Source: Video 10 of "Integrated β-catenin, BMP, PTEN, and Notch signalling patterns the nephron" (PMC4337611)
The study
The authors grow embryonic mouse kidneys (dissected at E12.5) as whole organs in culture, change signalling pathways with small-molecule inhibitors or mutations, and follow how nephrons form and become divided into segments. Such a kidney contains a branching ureteric bud, and nephrons form from the mesenchyme around it.

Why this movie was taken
It compares a kidney in control medium (left, CTRL) with one in 20 µM Ly294002, a PI3K inhibitor (right; the caption prints Ly294003). Both carry TCF/Lef::H2B-GFP, a nuclear green reporter of β-catenin signalling. Top row: GFP over brightfield; bottom row: GFP alone. Live imaging used a 4× objective. Brightness was adjusted for display, so bright areas may look saturated. Scale bar 250 µm. Elapsed time in minutes is printed on the top panels; the file's first frame reads 2640 min and its last 2580 min, so the first frame seems out of sequence. The frame interval is not stated for this movie.

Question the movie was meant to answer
Does inhibiting PI3K change β-catenin reporter signal or the growth and shape of the cultured kidney, and if so where and when?

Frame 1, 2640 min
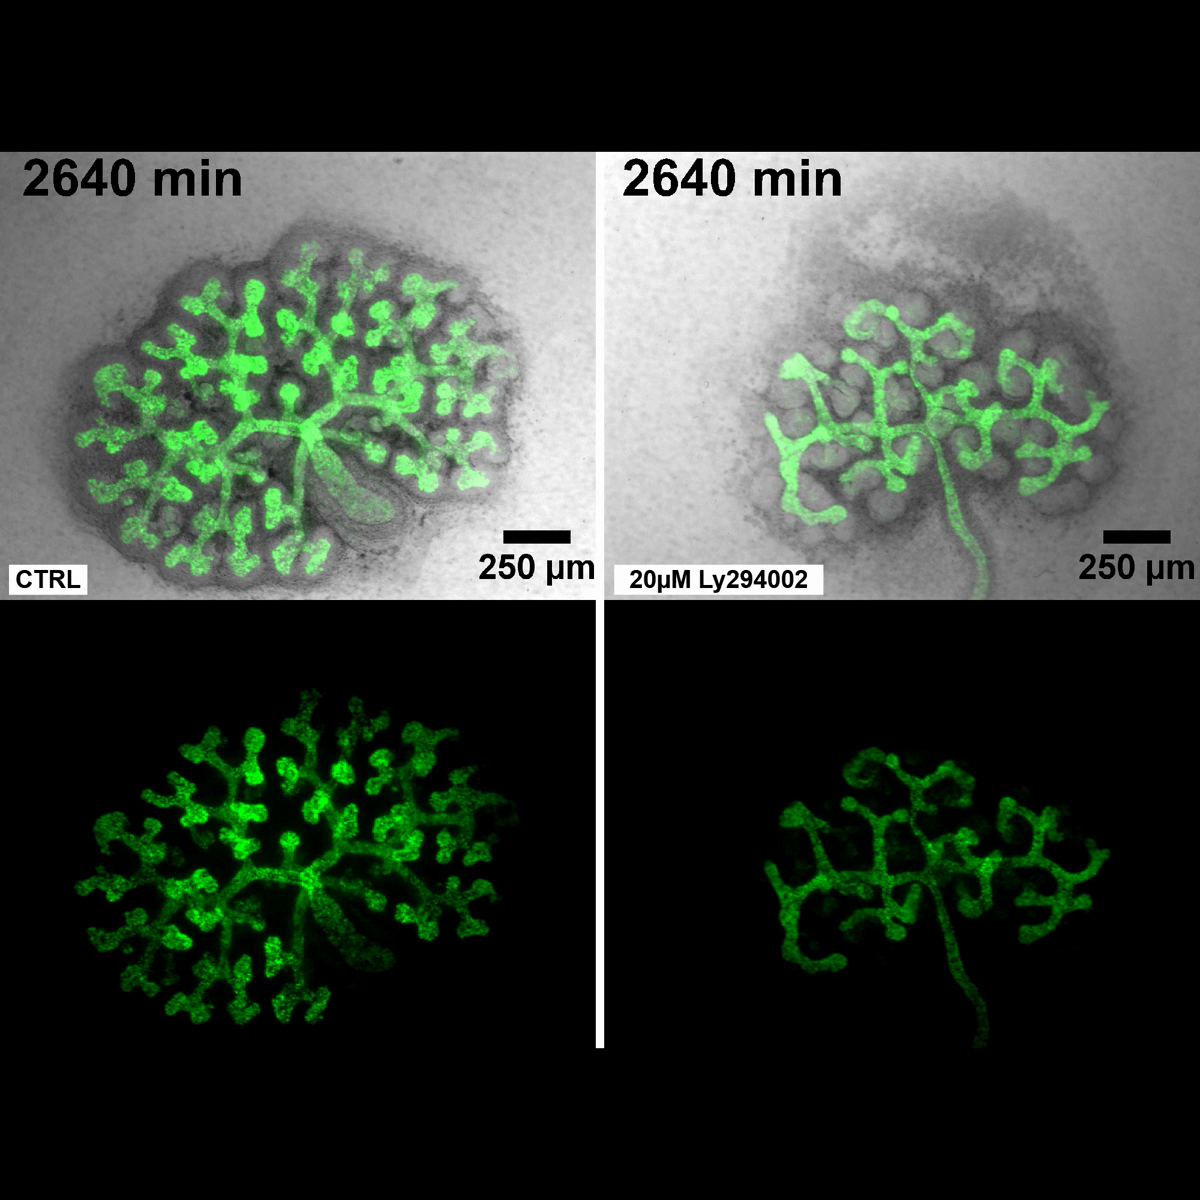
An embryonic kidney builds itself through exchange between two tissues. The ureteric bud, an epithelial tree that becomes the collecting ducts and ureter, branches in response to GDNF from the surrounding mesenchyme. Bud-derived Wnt9b in turn helps trigger mesenchymal cells beside the tips to condense into vesicles, which elongate into segmented nephrons. PI3K is known from other work to act downstream of the GDNF receptor RET, so Ly294002 could impair branching as well as alter β-catenin activity in nephrons. TCF/Lef::H2B-GFP reports β-catenin-driven transcription, but stable H2B-GFP can outlast the signal.

The clock reads 2640 min, so this out-of-sequence frame shows a late outcome, not the starting state. In both kidneys the reporter is strongest in the ureteric tree. The control has built a dense tree with many swollen tips, and its wide ureter lies within layered mesenchyme. The treated kidney has fewer, slimmer branches, several ending in long curved tips, and a thin ureter. Rounded bodies, probably early nephrons, nestle against its branches with little GFP, so nephron formation has apparently begun despite the inhibitor. Reporter activity persists in the treated bud, though seemingly weaker. Earlier frames must show whether the kidneys started alike and when they diverged.

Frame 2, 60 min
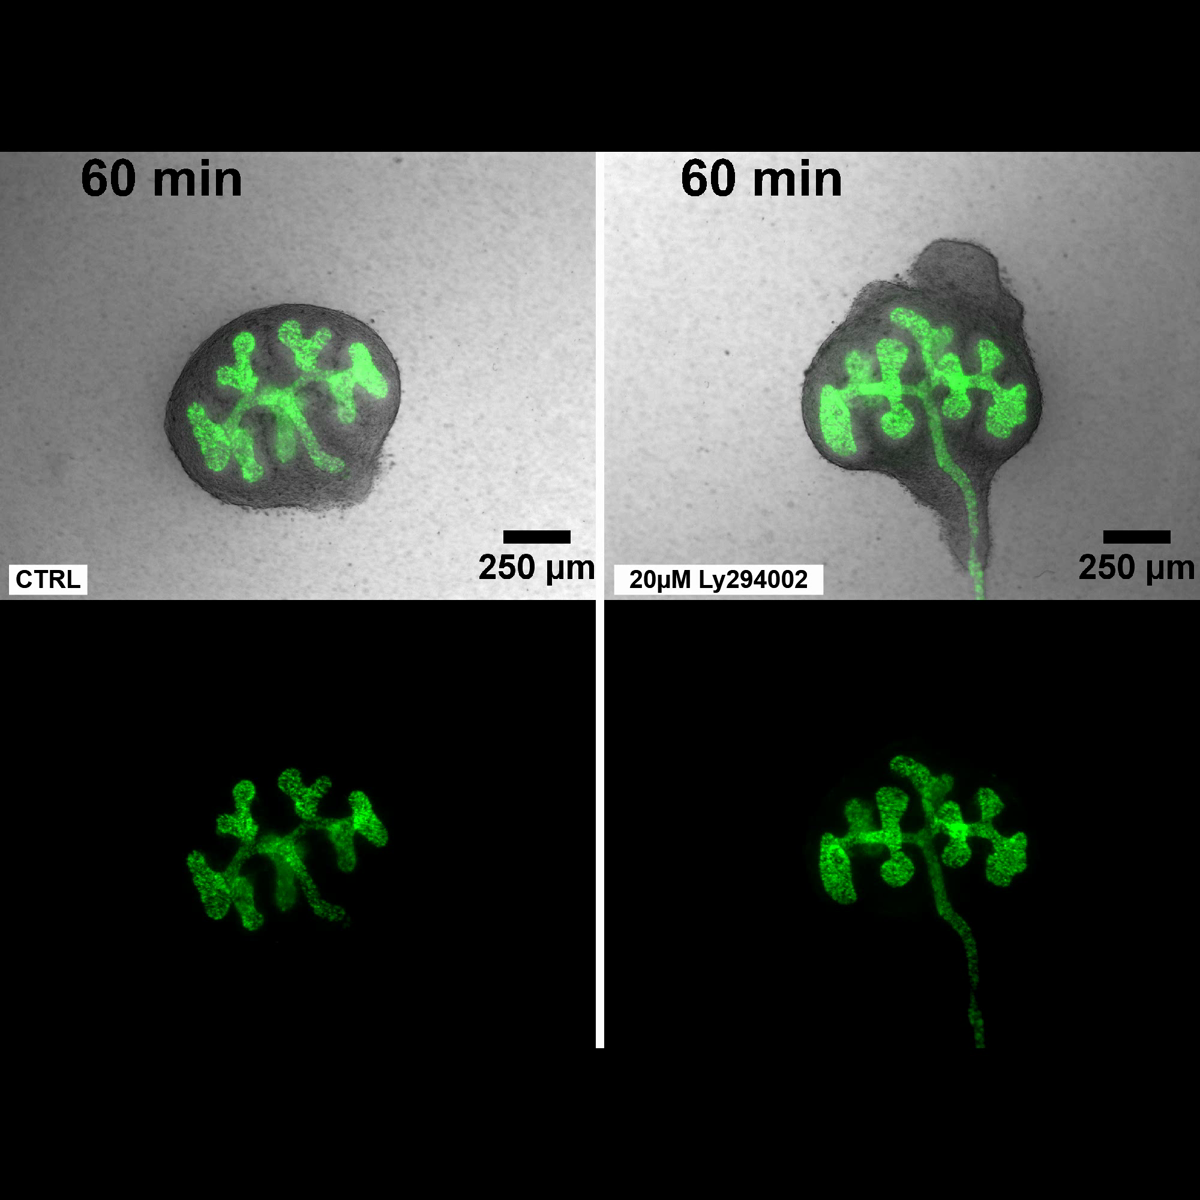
The clock returns to 60 min, so this is the near-starting state, and the two kidneys begin closely matched. Each has a ureteric tree with roughly a dozen broad, swollen tips inside compact mesenchyme, and no distinct nephron bodies can be made out yet. The treated tree is if anything slightly larger, about 0.80 mm across against 0.77 mm. The reporter is confined mainly to the bud, at similar brightness in both, so an hour on the clock shows no obvious loss of β-catenin activity in the treated bud; stable H2B-GFP would hide a rapid drop anyway.

The sparse treated tree at 2640 min therefore reflects reduced later growth rather than a smaller start. Its tips were as swollen as the control's and became slim afterwards. Weaker RET–PI3K signalling in tip cells could explain that, though this is inference.

The treated ureter is already long and thin while the control's is short. Ureter length thus probably reflects dissection, as does the extra tissue attached to the treated kidney.

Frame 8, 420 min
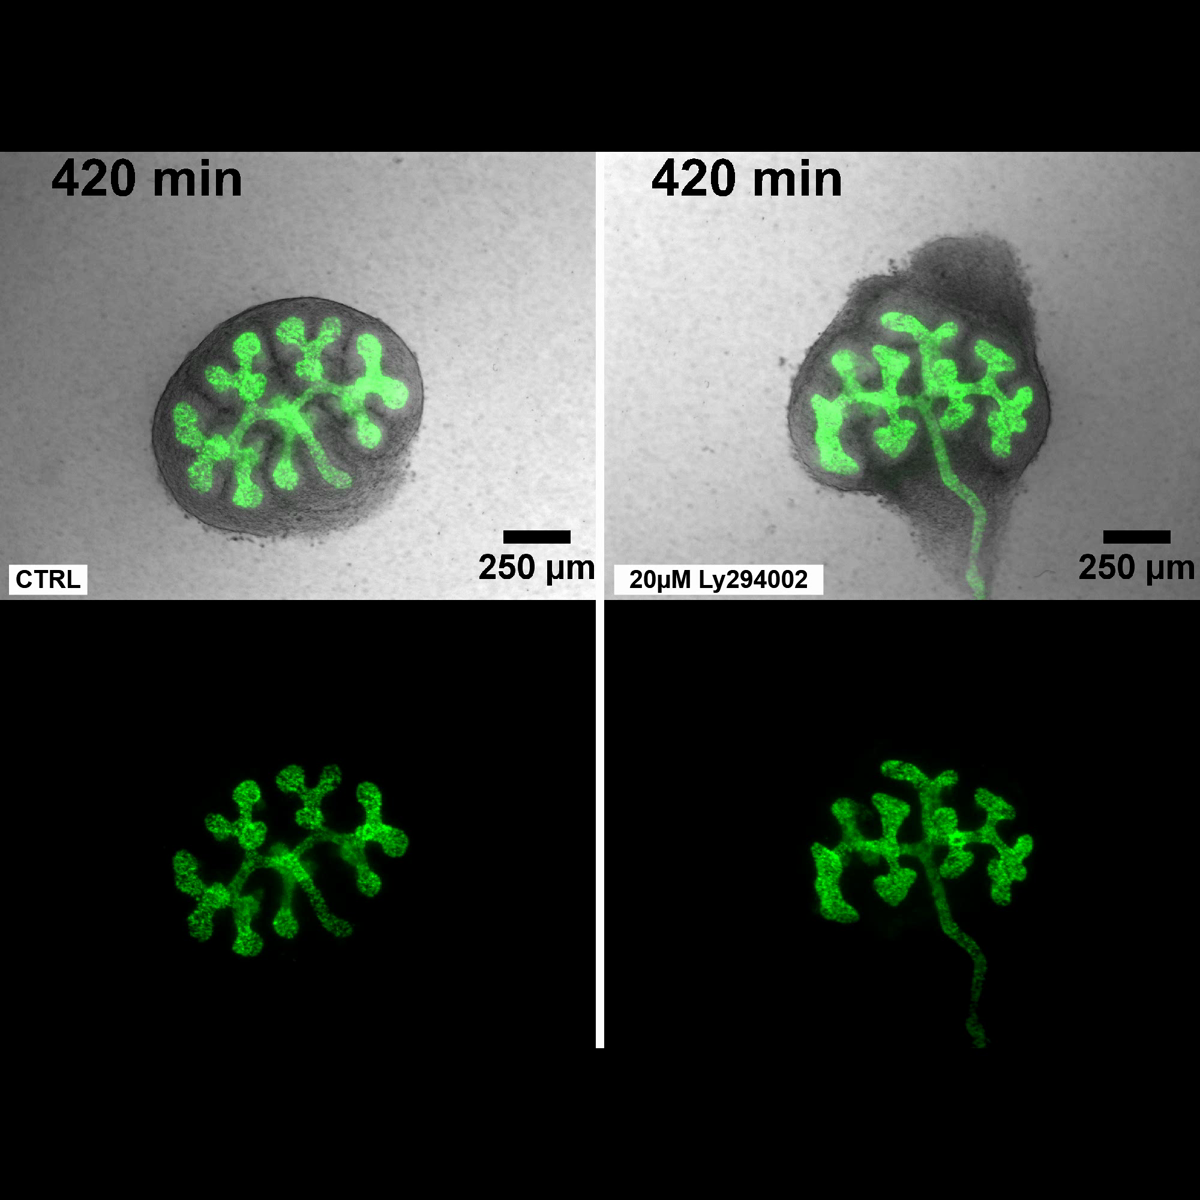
In both kidneys the ureteric bud keeps branching, so PI3K inhibition has not stopped morphogenesis in these six hours. The control's broad tips gradually resolve into round ampullae on narrower stalks, and its lower lateral tip separates into distinct buds. Treated tips also widen and fork, several becoming T-shaped or angular, and the largest lateral tip stays a long, wavy lobe. Both trees now have about 15 to 20 tips, the treated one slightly more, and tips remain equally wide. The shape differences probably reflect different stages of the same branching cycle, since a tip flattens before it splits. Forks already under way could also finish by cell rearrangement without much new growth.

The control tree spreads faster, by about 17% in width against 7%, and the whole kidneys by roughly 15% and 10%, though flattening in culture may add to both.

The reporter stays mostly bud-restricted and similarly bright, giving no sign of early β-catenin loss. A faint glow in one treated fork could be a first nephron aggregate or out-of-focus bud. Tissue around the treated ureter and attached lobe spreads outward, so its cells remain motile under the drug.

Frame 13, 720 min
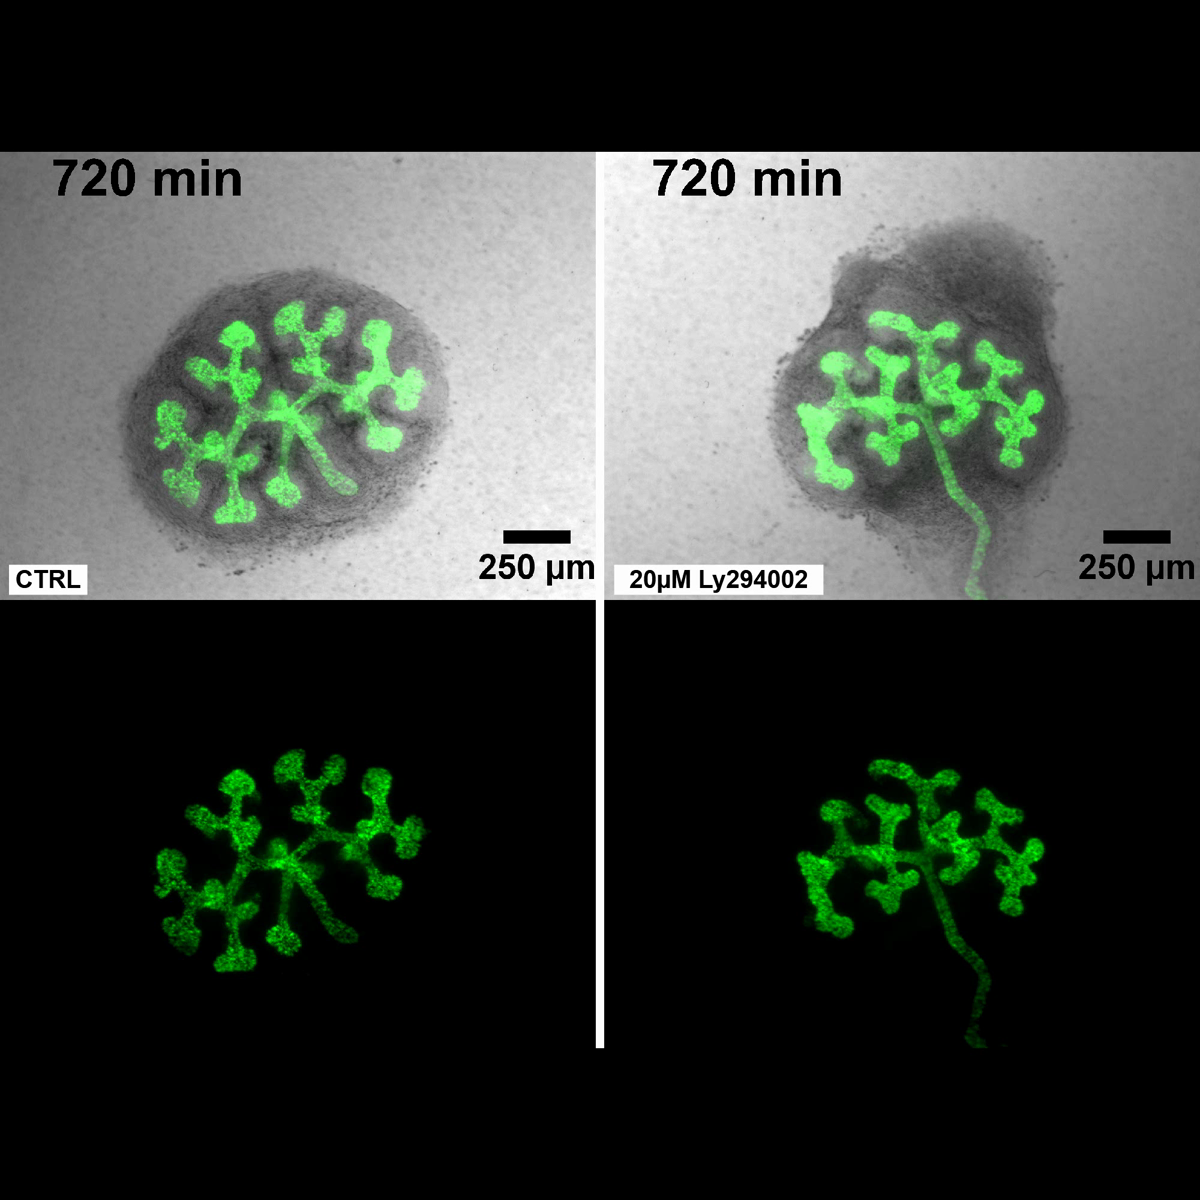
Ureteric tips in both kidneys go through another round of branching, so PI3K inhibition still has not stopped bifurcation after about 12 hours, but the control bud now adds tissue faster. Its reporter-bearing area grows by about a quarter against less than a tenth for the treated tree, and its tip number overtakes. Control ampullae broaden and flatten, the lowest becoming a T on a lengthening stalk, as expected before a tip splits. Treated T-shaped tips resolve into small paired buds, and the large lateral lobe thins in its middle while swelling at its ends. Smaller daughter buds could mean splitting is outpacing the supply of tip cells.

The trees widen by about 15% (control) and 11% (treated), and the whole kidneys by about 20% and 11%. The control's crisp margin becomes diffuse as peripheral cells spread, so part of that last gap is probably flattening.

The first probable nephrons appear. In the treated kidney a small rounded body with faint nuclear reporter dots sits in a branch fork above the lateral lobe, and pale patches lie under the uppermost branch and beside the lobe. In the control a dark-edged rounded body lies against a lower branch. Bud reporter brightness remains comparable.

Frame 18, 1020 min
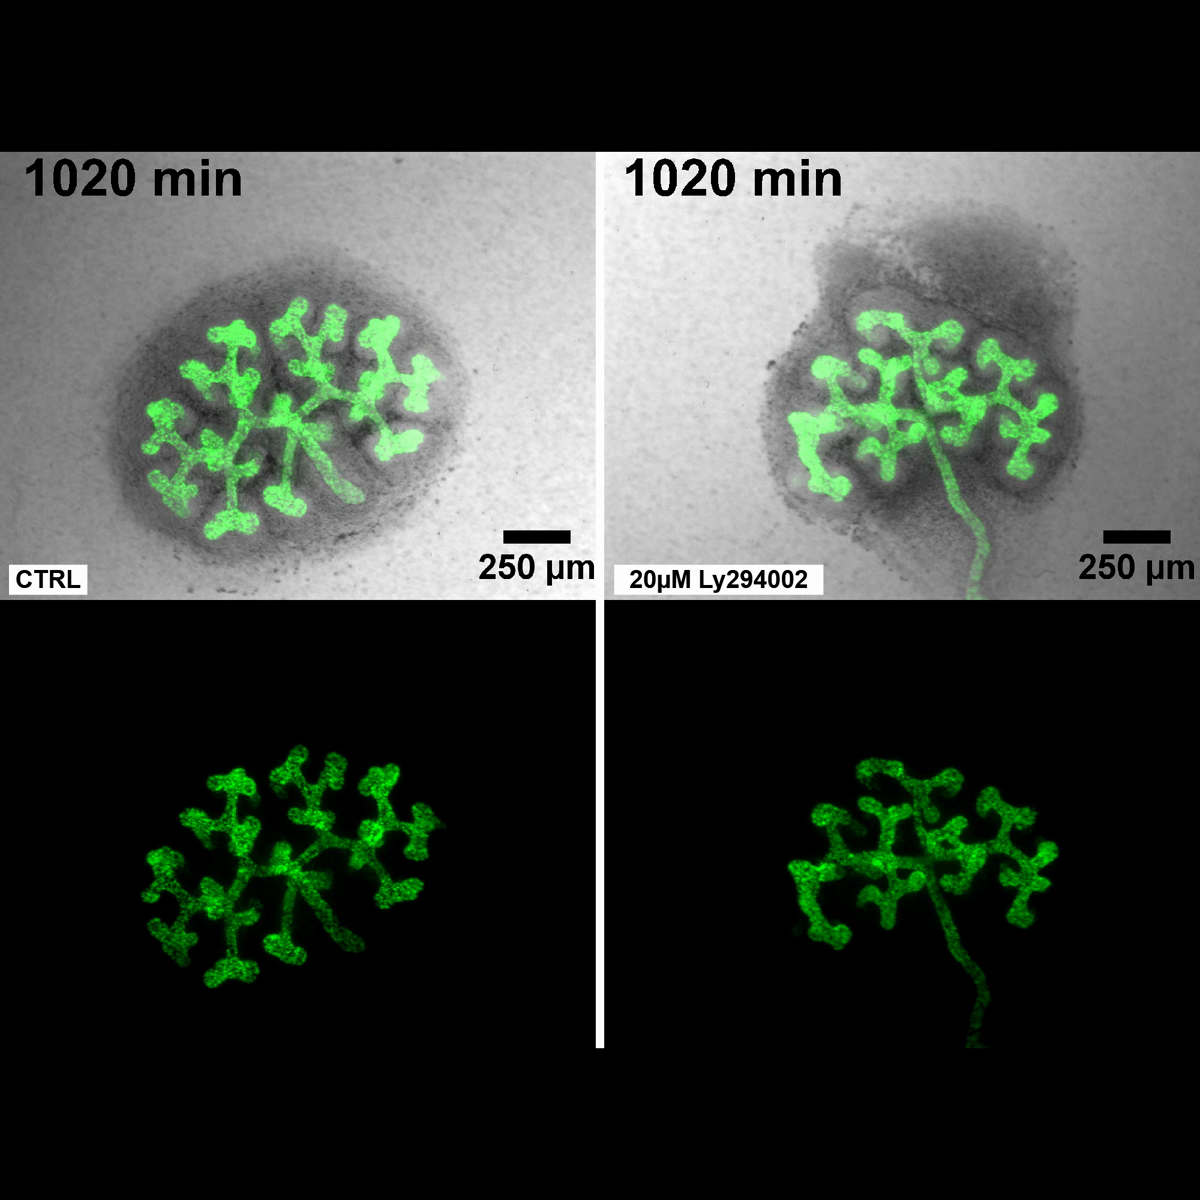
Ureteric tips still split in both kidneys, but after about 17 hours the control bud is clearly out-branching the treated one. Since 420 min the control has roughly doubled its free tips, to about 35, while the treated tree has stayed near 20. Control ampullae flatten almost together: the round bud beside the ureter broadens into a T, the lower lateral one becomes two-lobed, and the lowest T gains distinct shoulders. Treated tips pass through similar steps more modestly: small paired buds separate and lengthen, the lobe's lower end forks, but few swell into broad ampullae. The deficit is thus in making new tips, not in a complete block of splitting.

The trees widen by about 11% and 8%, so width alone understates the gap. The tissue attached to the treated kidney thins and becomes patchy, so its cells are probably dispersing.

Rounded bodies, probably early nephrons, are now distinct in treated forks, under the uppermost branch and beside the lateral lobe. Faint nuclear dots inside one of them suggest weak β-catenin activity there. The control body against a lower branch also carries faint reporter. The treated bud has begun to dim, by about a tenth from its earlier level, while the control holds steady; both ureters stay dimmer than tips.

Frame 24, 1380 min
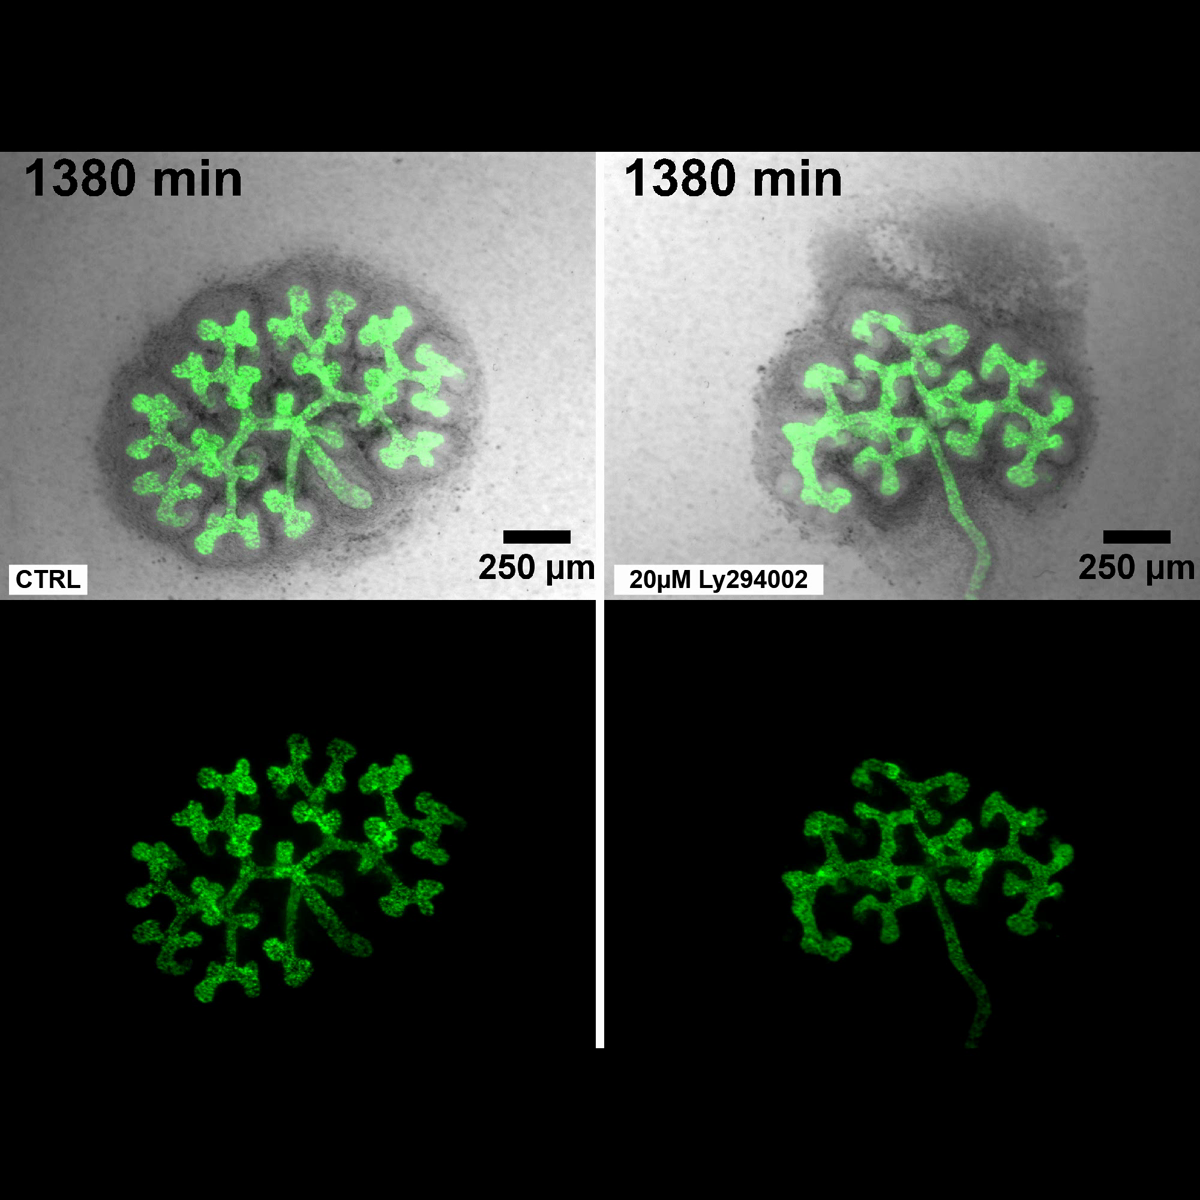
The ureteric trees part further in how their tips grow. Control tips complete one split and begin the next: the lowest T gradually spreads into two arms whose ends are becoming lobed, the tip beside the ureter turns two-lobed, and the lower lateral tip develops several buds. Treated tips still add some small forks, but mostly they lengthen and bend. The uppermost pair and those on the side opposite the lateral lobe become slim hooks, while the lobe's lower end forks only slightly further. The control tree widens by about 12% against 8%, and its reporter-bearing area grows by about a quarter against 7%. Weaker RET–PI3K signalling could reduce the supply of cells to new tips; in other work Ret mainly guides bud cells into the tips rather than driving their division (PMC4760680).

Nephrons advance in both kidneys. Pale rounded bodies fill many treated crooks, and faint nuclear reporter persists in some. The control body against a lower branch has curled toward a comma shape.

The treated bud is now about 15 to 20% dimmer than at its early peak. In the control the outermost tips have also faded while the inner tree stays bright. The control ureter thickens a little; the treated one stays thin.

